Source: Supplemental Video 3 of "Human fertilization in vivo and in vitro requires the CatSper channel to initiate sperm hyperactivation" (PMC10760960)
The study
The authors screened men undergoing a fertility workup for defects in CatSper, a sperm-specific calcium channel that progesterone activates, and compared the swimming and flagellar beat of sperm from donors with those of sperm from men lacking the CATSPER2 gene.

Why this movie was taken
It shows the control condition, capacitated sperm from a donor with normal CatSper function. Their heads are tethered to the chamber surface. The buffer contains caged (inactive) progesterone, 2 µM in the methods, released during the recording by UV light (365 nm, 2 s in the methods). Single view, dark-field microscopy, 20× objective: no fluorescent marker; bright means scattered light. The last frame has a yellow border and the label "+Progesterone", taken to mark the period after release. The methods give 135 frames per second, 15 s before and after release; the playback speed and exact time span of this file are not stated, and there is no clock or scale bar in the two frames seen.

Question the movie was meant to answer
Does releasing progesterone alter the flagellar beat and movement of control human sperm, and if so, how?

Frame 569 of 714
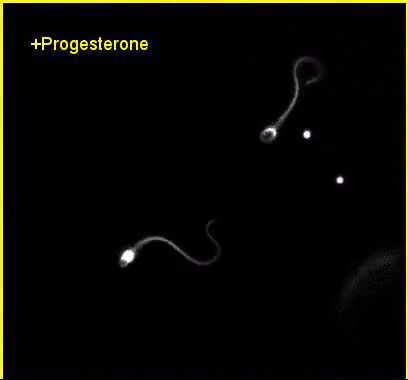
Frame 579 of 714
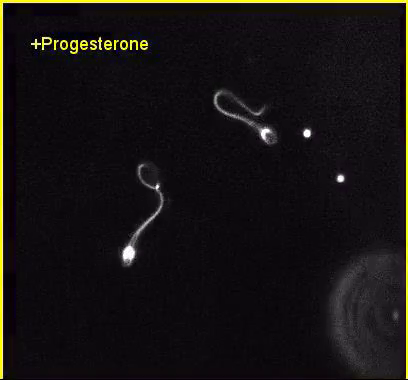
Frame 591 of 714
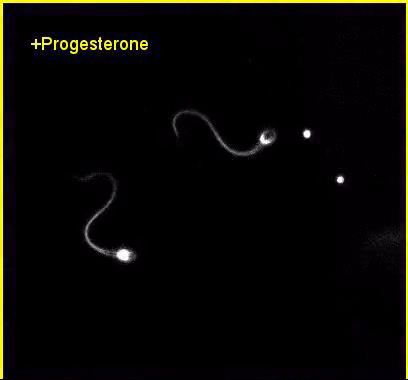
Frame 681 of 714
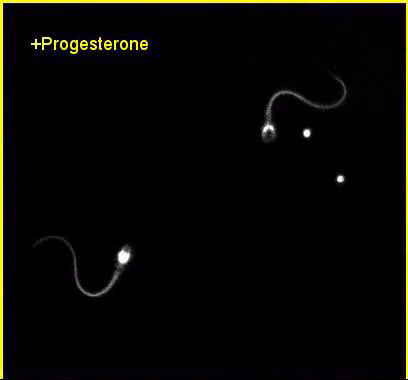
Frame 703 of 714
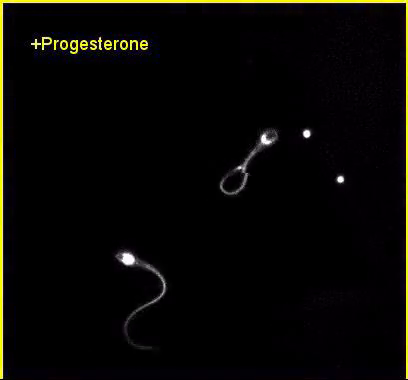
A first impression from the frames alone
Out-of-plane bending is locked to one half of the beat. The notes treat the intense fold scatter and missing tail stretches as a general rise in three-dimensional bending. The contact-sheet frames suggest a rule. When the favoured-side bend leads from the neck (529, 569, 591, 631, 681, 692, 703, 707, 713), nearly the whole tail lies in focus. When the opposing bend leads and the favoured bend has moved to the mid or distal tail (579, 590, 611, 651, 672, 705), intense nodes or gaps appear. Frame 550, with a favoured-side hairpin, also has an intense fold. I infer that the deep favoured-side bend tilts out of the plane as it travels outward, so each beat would have a nearly planar half and a non-planar half. Progesterone might then add periodic twist or lift as well as in-plane asymmetry, which could help a cell roll or leave a surface. Only a subset of images was compared, in one cell.

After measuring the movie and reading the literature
Sperm tail leaves the focal plane every beat
In one progesterone-stimulated human sperm, the deep tail bend lies flat near the neck, then appears to tilt out of the image plane at the same stage of each beat as it moves down the tail.

The limits first. One focal plane cannot give tail height, so tilt is inferred, and its cause is untested. The pattern is strong in one of two stimulated control cells.

The reader noticed that the lower sperm's tail looks complete in some late images and broken by glaring spots in others, and proposed that this follows the beat. It does. I placed each image in the beat from the first part of the tail only, and scored spots and length farther out. After the cell flips over, when its spin reverses and the deep bend changes sides, bright folds appear in 33 of 38 images with little or opposite neck bend and in 4 of 56 with a clear favoured-side neck bend; the visible tail measures 110 against 139 pixels. Three neighbouring eighths of the cycle hold 35 of 39 folds, so this is less than half a beat. The shortening barely exceeds the time-shift control; the fold timing exceeds it more clearly.

In phase order, a deep bend lies flat near the neck, then farther out becomes a bright-tipped hairpin with a gap, then a compact knot, then a tip loop. The shortening remains at low brightness cut-offs and light is not lost, which fits a segment seen nearly end-on. Overlapping strands would share some of these signs but not folds three to four times brighter than the near tail. The head outline does not change with bend, although it stretched during the real flip, so tilt probably arises along the tail; a saturated head could hide small rocking.

Several results narrow the claim. Before the flip, folds are also phase-locked, but the tail is not shortened then; favoured-side phases are the short, dim ones. The apparently flat half thus depends on face, focus or glass. In the second cell, locking is present in two of three windows after release and in one of these depends on the cut-off. Before release the lower cell has 2 folds in 115 images, and none in 17 just after the label appears. The knockout cell has none in 311, but its tip is often out of focus. A link to progesterone is plausible, not shown. Rolling or leaving a surface was not tested.

The paper plots in-plane measures only (Figs 7, 8, Supplementary Fig 8). Out-of-plane waves each beat are known in tethered mouse sperm, flips with spin reversal likewise, and twist in human tails. What remains is a human case, after progesterone, tied to the outward stage of one bend. Multifocal imaging of more cells would settle it.

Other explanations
1. In-plane crossing or tight loop, about 15%. For: loops do cross, light is preserved and overlap also shortens the skeleton. Against: brightest nodes reach 3-4.5 x at fold tips, more than two strands give, with a gap beside them.
2. Motion blur, about 10%. For: exposure not stated. Against: 2/115 nodes before release in the same cell; shortening persists at a low cut-off. Part of the dim stretch may be blur.
3. Whole cell rocking about its axis each beat, about 20% as the source of tilt. For: known in tethered mouse sperm; before the roll head area varies slightly with bend (86 vs 80, rho -0.36). Against: no variation after the roll.
4. Fixed tilted beat plane, under 10%: the favoured phase keeps full length and large sideways reach.
5. Wall contact deflecting one side of the sweep, about 35% as cause of the difference between halves; not separable here.
6. Seam, repeated frames, illumination, second tail, under 3%: affected images removed; effect present in five of six azimuth sectors.
Rivals 3 and 5 are compatible with the observation, so the figures do not sum to one.

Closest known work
Nearest opened: PMC6023239 (in part). Mouse sperm, free and tethered, carry Z-excursions down the flagellum each beat, with both principal and reverse bends. Same: beat-locked travelling out-of-plane wave in tethered cells. Differs: mouse, measured in 3D, no progesterone step, not tied to one bend.
PMC4354980 (opened): tethered mouse sperm flip face and reverse spin; head brightness oscillates 1-2% each beat (abortive roll). Covers the roll-over and a beat-locked roll attempt; differs in being a head signal in mouse.
PMC8249298 (in part): human sperm have torsion peaks between two nearly flat segments and a non-planarity ratio. Differs: free-swimming, symmetric beat.
PMC8319204 (in part): dark-field multifocal human sperm, fluctuating non-planarity (about 0.26); says tethering aligns the beat plane with the glass, which contrasts with this cell.
PMC5680276 (in part): tethered human sperm, caged progesterone, second harmonic; two-dimensional.
PMC4448887 (searched, no match). PMC13288012, PMC10729817, PMC9502204 seen only in searches.
Left as new: the confinement, in a human sperm after progesterone, to the stage when the favoured bend is mid to distal; one clear cell.

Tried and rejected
Two tracings with a wrong head centre discarded. Against the reading: gaps also occur in the favoured phase before the roll; tail width rises with nodes after the roll but not before; median tail brightness follows bend even in the knockout, so it was not used as a focus score. Upper cell: no phase locking before release (9/114, p=0.43) or at 401-500 (6/50, p=0.39); locking at 281-400 (10/59, R=0.85, shift maximum 0.67) and 519-713 (14/96, R=0.66, shift maximum 0.55), but at cut-off 1.4 the last falls to R=0.26, inside the shift null of 0.35. Seam and two bright dots compromise that cell. Onset: 0/17 nodes at 241-280 in the lower cell although the label is on. The knockout cell lacks nodes but its tail tip is often out of focus, so it is a weak control. Frames were not converted to seconds.

